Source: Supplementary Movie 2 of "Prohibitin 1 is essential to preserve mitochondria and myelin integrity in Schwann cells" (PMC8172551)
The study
The authors delete the gene for the mitochondrial protein prohibitin 1 (Phb1) in mouse Schwann cells, the myelin-forming glia of peripheral nerves, and examine nerves, myelin and Schwann cell mitochondria.

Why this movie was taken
It is a live-imaging test of mitochondrial dynamics in primary Schwann cells isolated from mouse sciatic nerve and plated on laminin. Left panel, labelled Control: Phb1 wt/wt; P0-Cre; PhAM. Right panel, labelled Phb1-SCKO: Phb1 fl/fl; P0-Cre; PhAM. Both express the PhAM reporter, mitochondrially targeted Dendra2: green is unconverted mitochondria; red is mitochondria photoconverted by a 405 nm laser in one small circular region, about a third of the way along a process of each cell. Confocal, ×40 objective, ×3 zoom, 37 °C. The printed clock runs from 0 to 30 min over 25 frames; the exact interval is not stated. No scale bar is visible in the frames supplied.

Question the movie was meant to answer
What happens to the photoconverted (red) mitochondria over 30 min in each cell, and does this differ between control and Phb1-SCKO?

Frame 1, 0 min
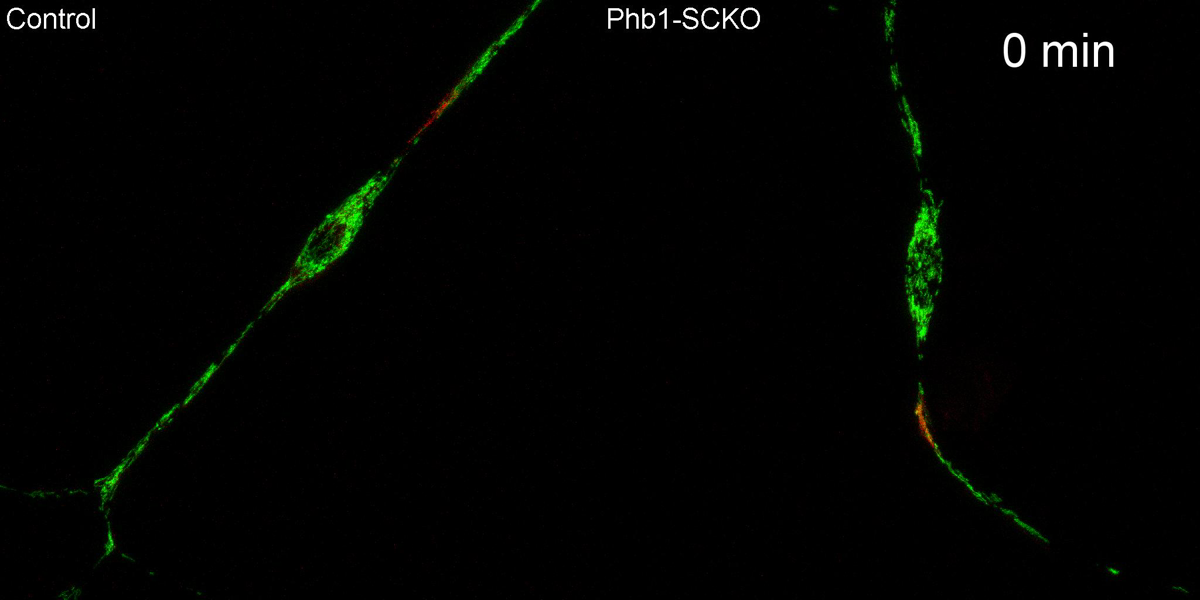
These are two Schwann cells outside the nerve, each with a spindle-shaped body around an unlabelled nucleus and long, thin processes. Mitochondria pack the cell body and extend along the processes, where, in other cells, motors carry them on microtubules while fusion and fission remodel them. PHB1 works with PHB2 in ring-like complexes of the inner membrane; in other cell types, losing them destabilises long OPA1, impairing inner-membrane fusion and cristae.

Matrix Dendra2 makes a pulse-chase possible. Converted protein can leave the marked zone if mitochondria travel, and can mix with unconverted protein if they fuse and share matrix. Converted signal appearing elsewhere alone would indicate transport; both forms within one mitochondrion would suggest fusion, although partial conversion or overlapping organelles could look similar.

At 0 min, each cell holds its main converted pool in one short stretch of process near the cell body. Both forms already overlap there, especially in the knockout, so overlap is not yet evidence of fusion. The control also has faint converted-channel signal around its nucleus, a baseline to discount later. Control mitochondria form long, often parallel threads; the knockout's look somewhat shorter and more separated, consistent with fragmentation, but one crowded cell per genotype cannot establish it.

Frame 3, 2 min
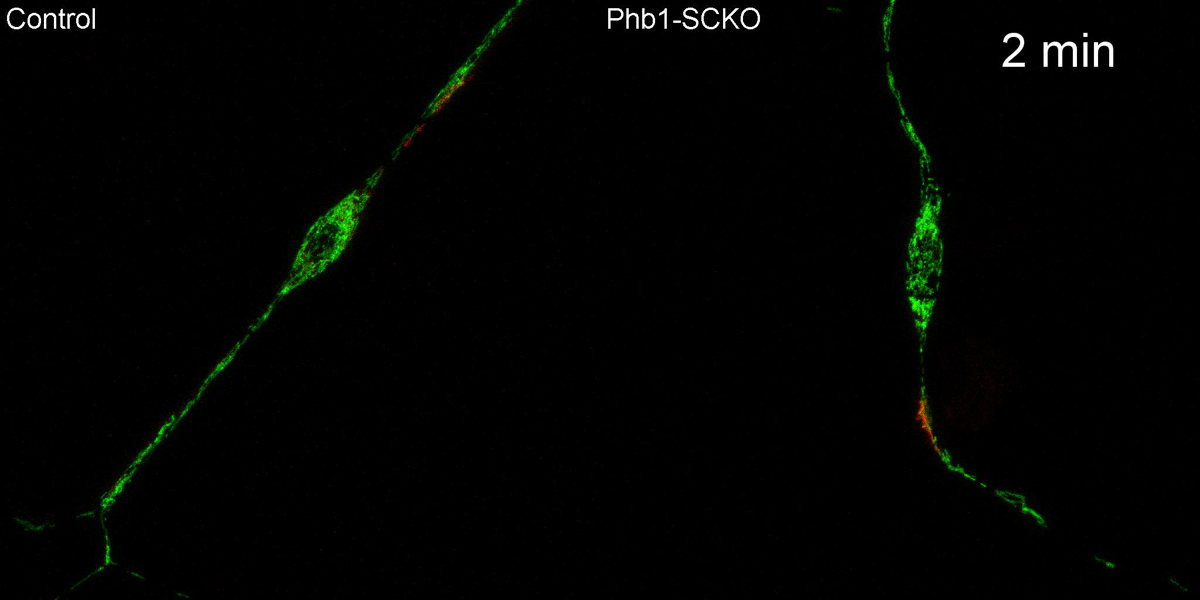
The control Schwann cell begins to rearrange the mitochondria in its marked process. By 2 min the single stretch of converted matrix has broken in two: a larger group among the unconverted threads and a smaller one nearer the cell body, with a nearly empty gap between them. Both forms leave the same gap, so whole mitochondria have moved apart; microtubule motors or local stretching of the process could do this. A spread in both directions is not shown. The converted image lags the unconverted one while the cell moves, and at 0 min the lag displaces even the faint signal of the cell body toward the far branch by about as much as the pool then seems to move outward. The same lag sets converted strands beside unconverted ones at 1 to 2 min, so their separation says nothing about whether they have fused. The specks at the neck of the cell body are equally uncertain.

In the knockout, the converted pool stays compact at the bend of its process. Unconverted mitochondria farther out do rearrange and open gaps, so the organelles are not globally immobile. Two minutes in one cell cannot yet show a transport defect.

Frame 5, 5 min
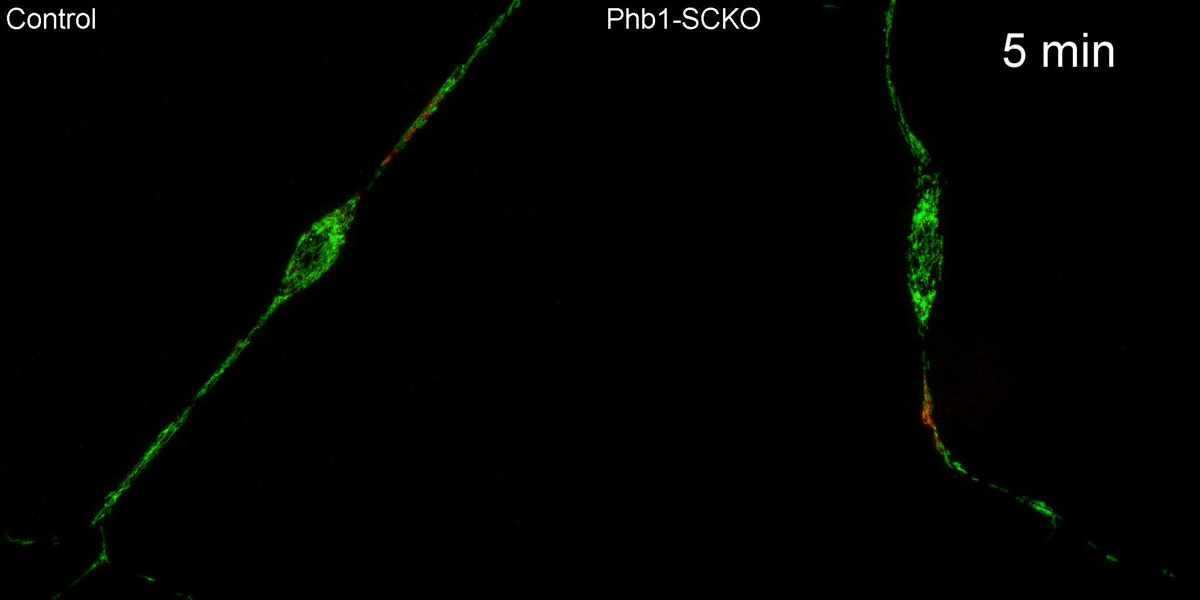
The control Schwann cell shifts the contents of its marked process toward the cell body over this interval. The whole cell slides the same way, toward its far branch point, but the converted matrix travels somewhat farther than the nucleus, and unconverted threads just beyond it shift inward too, by roughly two thirds as much. Much of the movement is therefore shared by the contents of the whole stretch, as when a trailing process shortens, with dynein or other motors perhaps adding the rest. The gap seen at 2 min narrows by 5 min, leaving a longer, broken row of converted pieces interspersed with unconverted threads. Discrete pieces still argue for whole organelles changing position more than for matrix spreading through a fused network; brief fusions could go unnoticed in such tightly packed threads.

In the knockout, the converted pool remains at the bend, bunching into a knot with a short extension toward the cell body. Mixed signal appears there, from either fusion or crowding. Farther out, the unconverted loop collapses into a compact cluster, so local motility persists without clear dispersal of the marked pool.

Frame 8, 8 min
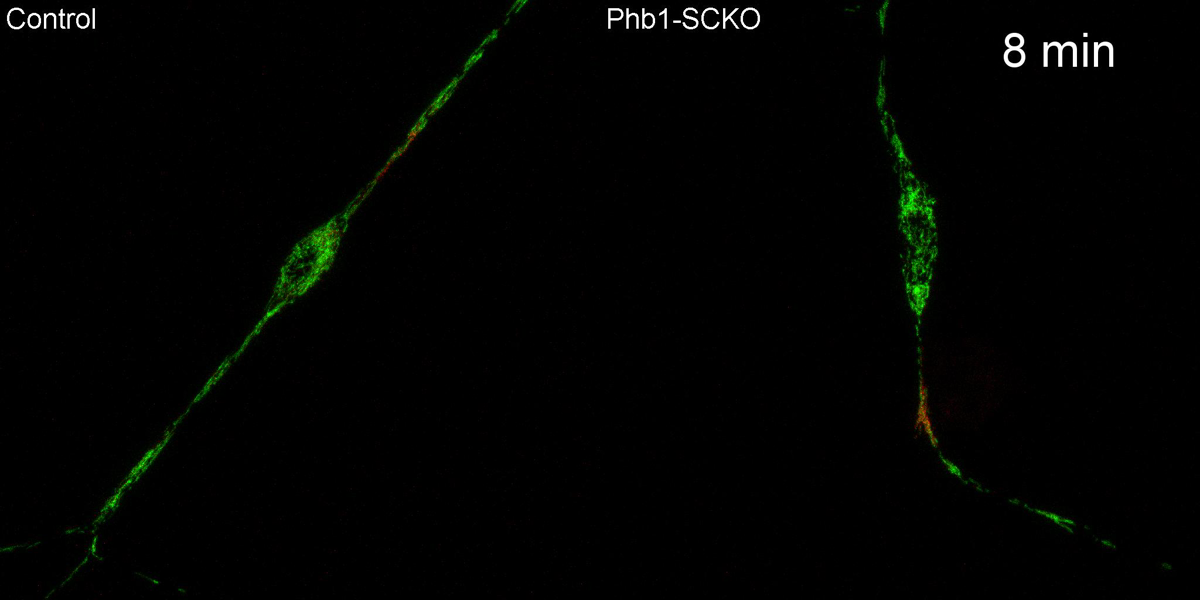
The control Schwann cell continues to draw the mitochondria of its marked process toward the cell body. The nucleus slides the same way and then slows to a near halt, but the converted row covers more distance, so the space between them shortens and fills with threads. Unconverted mitochondria just beyond the row move inward almost as far, so this is a shift of the process contents in bulk rather than selective transport of the converted organelles; a shortening process or dynein-driven traffic could both produce it. Converted pieces now lie close to the neck. Within the cell body the converted-channel signal is no stronger on the near side than at the start, so arrivals there are not shown.

In the knockout, the main converted pool stays anchored at the bend, where it widens into a small fork. A faint converted strand now reaches farther toward the cell body; because the body edges away from the bend, stretching could contribute as much as transport. Unconverted mitochondria bridge the gap at the opposite neck, and the distal cluster loosens into elongated pieces, so its collapse at 5 min was reversible. Motility therefore persists without PHB1, while the marked pool disperses little. Mixed signal at the bend still cannot distinguish fusion from crowding.

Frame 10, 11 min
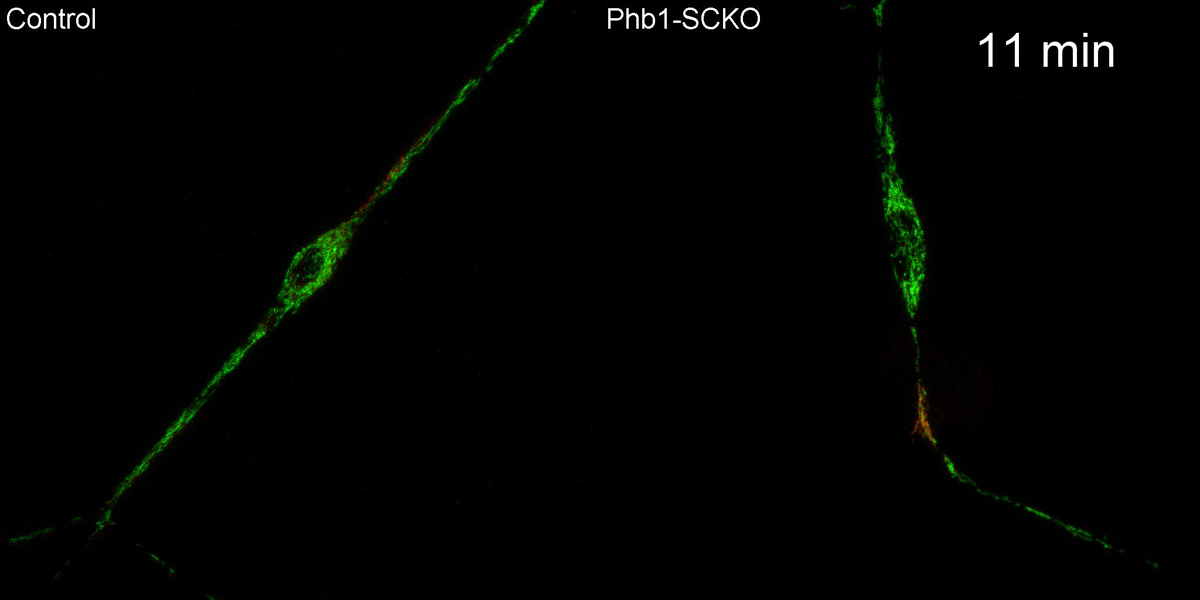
The control Schwann cell keeps pulling mitochondria inward along its marked process while its nucleus stands nearly still. Between 8 and 11 min the converted patch moves toward the body by about a fifth of the body's length, and unconverted clusters farther out move at least as far. The contents of the process therefore pack toward the body together, as they might if this side were a trailing process being withdrawn; a collective run of motors toward the body is the alternative. The row also thins and dims, and its inner end now reaches the near neck. At 10 min the converted strand lies clear of the unconverted threads along the process, but that is channel lag during sideways movement, because the two realign by 11 min; it gives no evidence against mixing. Passage through the body is not shown.

In the knockout, the marked pool remains at the bend as a compact fork, with no clear lengthening. The faint strand toward the body recedes slightly, so its advance at 8 min was not lasting. A gap in unconverted mitochondria opens at the neck on the marked side, and the distal cluster draws out into a thin row: local rearrangement persists without net dispersal.

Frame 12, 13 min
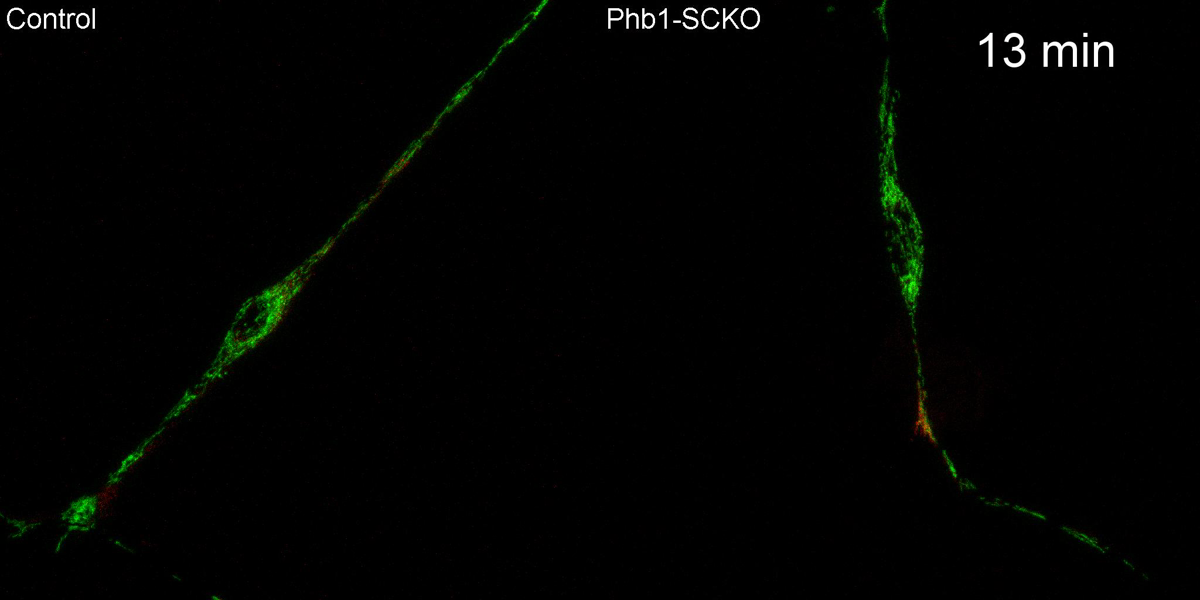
The control Schwann cell throws its body along its own process, and its mitochondria redistribute with it. After the pause at 8 to 11 min, the nucleus advances toward the branch point by more than half the body's length in about 2 min, most of it in the first minute. Ahead of it, unconverted mitochondria gather into a swelling that reaches the branch by 13 min, leaving the process between swelling and nucleus thinner. Migrating neurons form a similar dilation before the nucleus follows (PMC5532600), and cultured Schwann cells move their body by myosin II-dependent pull from the leading process (PMC3522601); the same forces probably act here.

The brighter converted patch stays nearly in place as the nucleus leaves it, so the process between them lengthens. Dimmer converted signal extends from the patch toward the trailing side of the body, so part of the pool probably travels while part lags. The diffuse converted-channel haze behind the swelling and body is a channel lag: it copies their mitochondria, displaced toward where they have just been.

In the knockout, the marked pool holds at the fork. Its prongs now separate partly from an unconverted strand, so some earlier mixed signal was probably crowding. A faint converted strand again extends toward the body.

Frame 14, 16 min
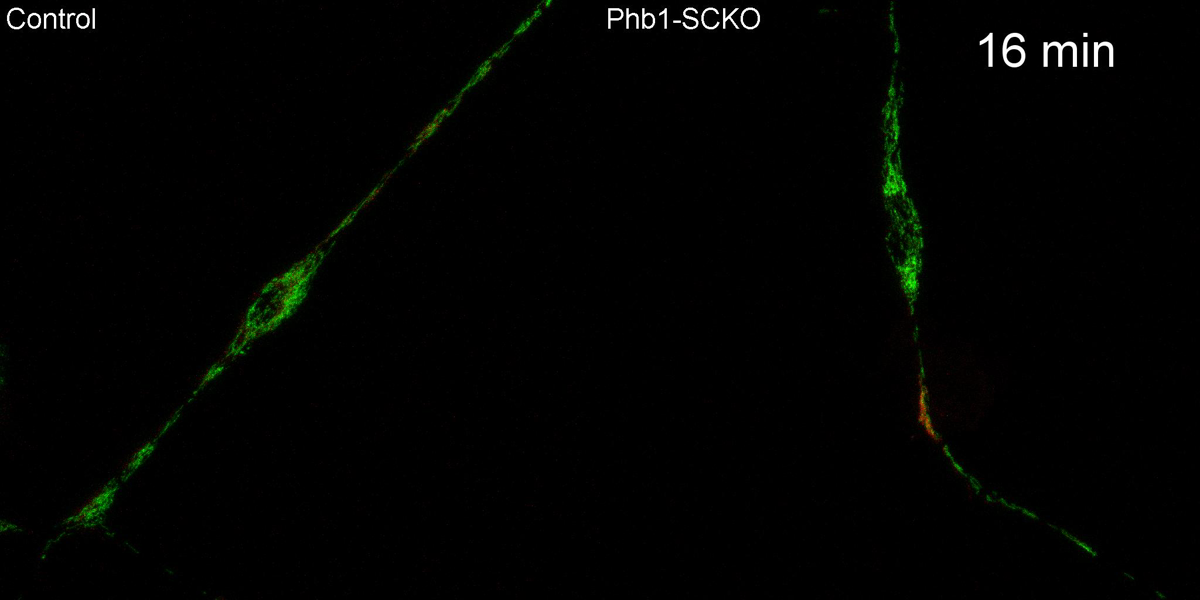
The control Schwann cell reverses: its nucleus, which had advanced toward the branch point, now slides back, mostly after 15 min. The mitochondrial swelling at the branch stretches from a compact ball into a wedge pointing toward the body. Isolated Schwann cells in culture also sometimes reverse their body movement spontaneously, and lowering myosin II activity at their front makes reversal common (PMC3522601). A shift in the balance of pull between the two processes would therefore explain this one, so 13 min was not the start of sustained migration.

The brighter converted patch moves outward farther than the nucleus does, and unconverted mitochondria beyond it move outward with it, so most of this is the marked process carrying its contents along as it is pulled or re-extended. A dimmer converted strand stays nearer the body. The faint converted-channel signal around the body and swelling switches to their other side as the movement reverses, as a channel lag must, and is not evidence of arrivals there.

In the knockout, the body barely moves and the fork folds into one narrow strand along the process, which now curves more smoothly. Unconverted mitochondria beyond it remain in a broken row. The marked pool reshapes, probably as the process straightens, without dispersing.

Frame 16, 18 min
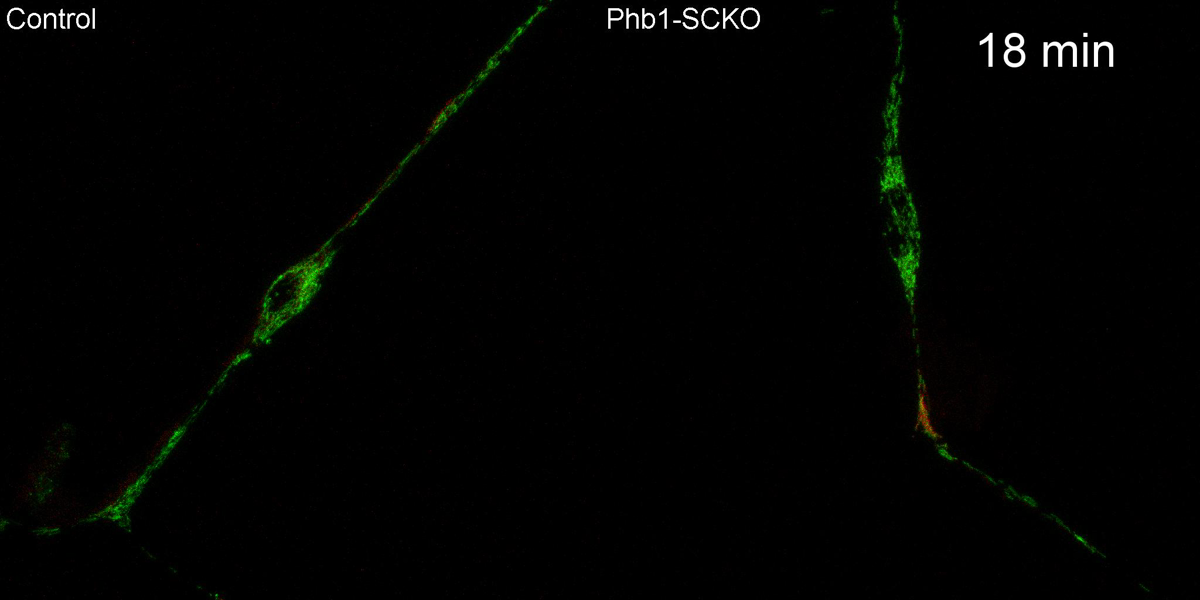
The control Schwann cell keeps retracting along its process, and its far branch point now follows the nucleus. Mitochondria at the branch spread from a wedge into a long column toward the body, while the near neck thins and nearly empties. This fits tension transmitted along the process, probably with actomyosin contraction and weakened adhesion at the branch. Faint, punctate mitochondria of what is probably a neighbouring cell enter the field and come nearer the branch, but a clear gap remains between them and the process at 18 min. The retreat was under way before they came near, so contact is an unlikely trigger, although the unlabelled membrane of either cell could reach farther.

The brighter converted patch again shifts outward with the body, leaving dim converted strands behind, so process movement could explain much of its displacement. Converted-channel haze trails the column and even the unmarked neighbour, which strongly supports a timing lag over converted organelles arriving there.

In the knockout, the process kinks sharply again and the marked strand widens into a small wedge at the bend. The pool thus changes shape reversibly with the process but still does not disperse; unconverted mitochondria beyond it persist as a few elongated pieces.

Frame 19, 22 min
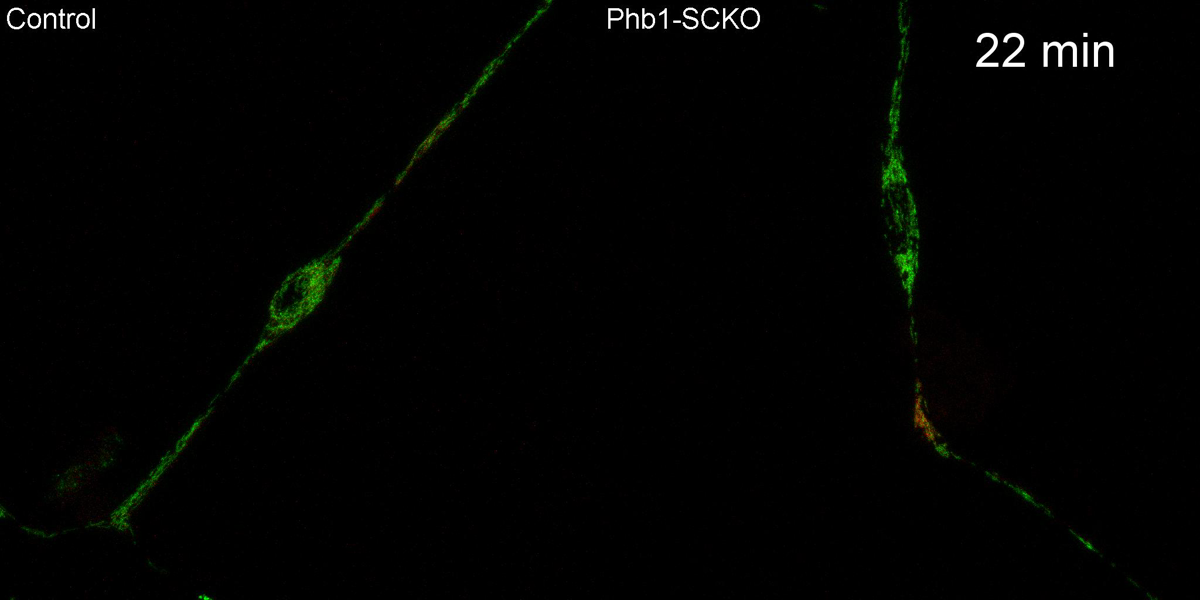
The control Schwann cell pauses its retraction: nucleus and branch point barely move, and mitochondria refill the thinned neck. Threads bridge most of the gaps between body and branch by 22 min, while those at the branch draw into a slimmer, more parallel column, probably by transport along microtubules as tension eases.

With the body nearly still, the converted haze beside the column largely disappears, as expected of a channel lag, and the two forms can be compared directly. The main converted patch broadens back toward the body, so its earlier outward shift was not sustained, and separate converted pieces lie between it and the nucleus. The patch now coincides well with unconverted signal, consistent with fusion or tight packing. Loss of unconverted fluorescence also contributes to a mixed look: it has fallen throughout the cell while the faint converted-channel background has not, so even the never-converted far process looks more mixed than at the start. Converted specks among perinuclear mitochondria remain at that background and do not count as arrivals.

In the knockout, the marked pool stays at the bend as a slightly broader wedge with mixed signal, still without clear dispersal; the unconverted row beyond it breaks into more separated pieces.

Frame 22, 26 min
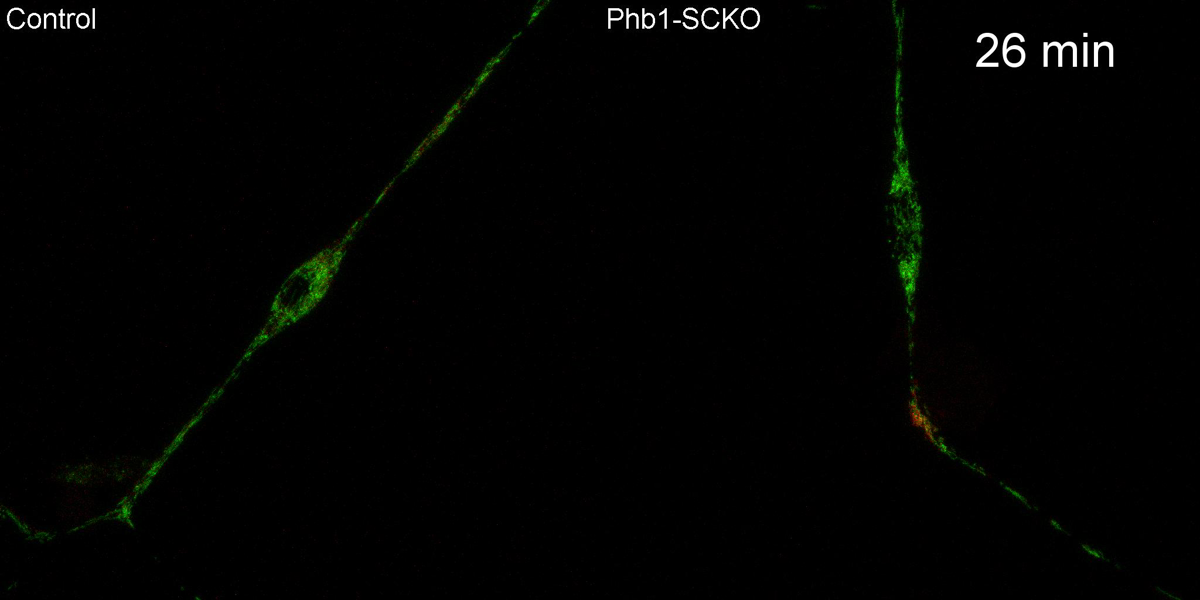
The control Schwann cell keeps spreading its converted mitochondria along the process while its body barely moves, so sliding of the cell explains this step less well than motor transport. The main patch dims and lengthens into strands interleaved with unconverted threads. The smaller pieces between it and the body change position from frame to frame, and some signal lies at the near neck at 26 min, although a small channel offset in that frame leaves it uncertain. The cell body itself shows no rise in converted signal, so entry around the nucleus is not shown. Dimming of the patch and its even overlap with unconverted threads fit dilution by fusion, but dispersal, focus and the general loss of unconverted fluorescence could also contribute. At 23 min the mitochondria of the probable neighbour swing up against the process beside the branch, and the cell shows no evident retreat in response.

In the knockout, the body edges toward the bend and its far mitochondrial cap draws into a longer taper. The converted pool merely narrows at the bend, with a faint strand toward the body, while mitochondria farther out remain short and separated. They still rearrange, but the marked pool stays largely local.

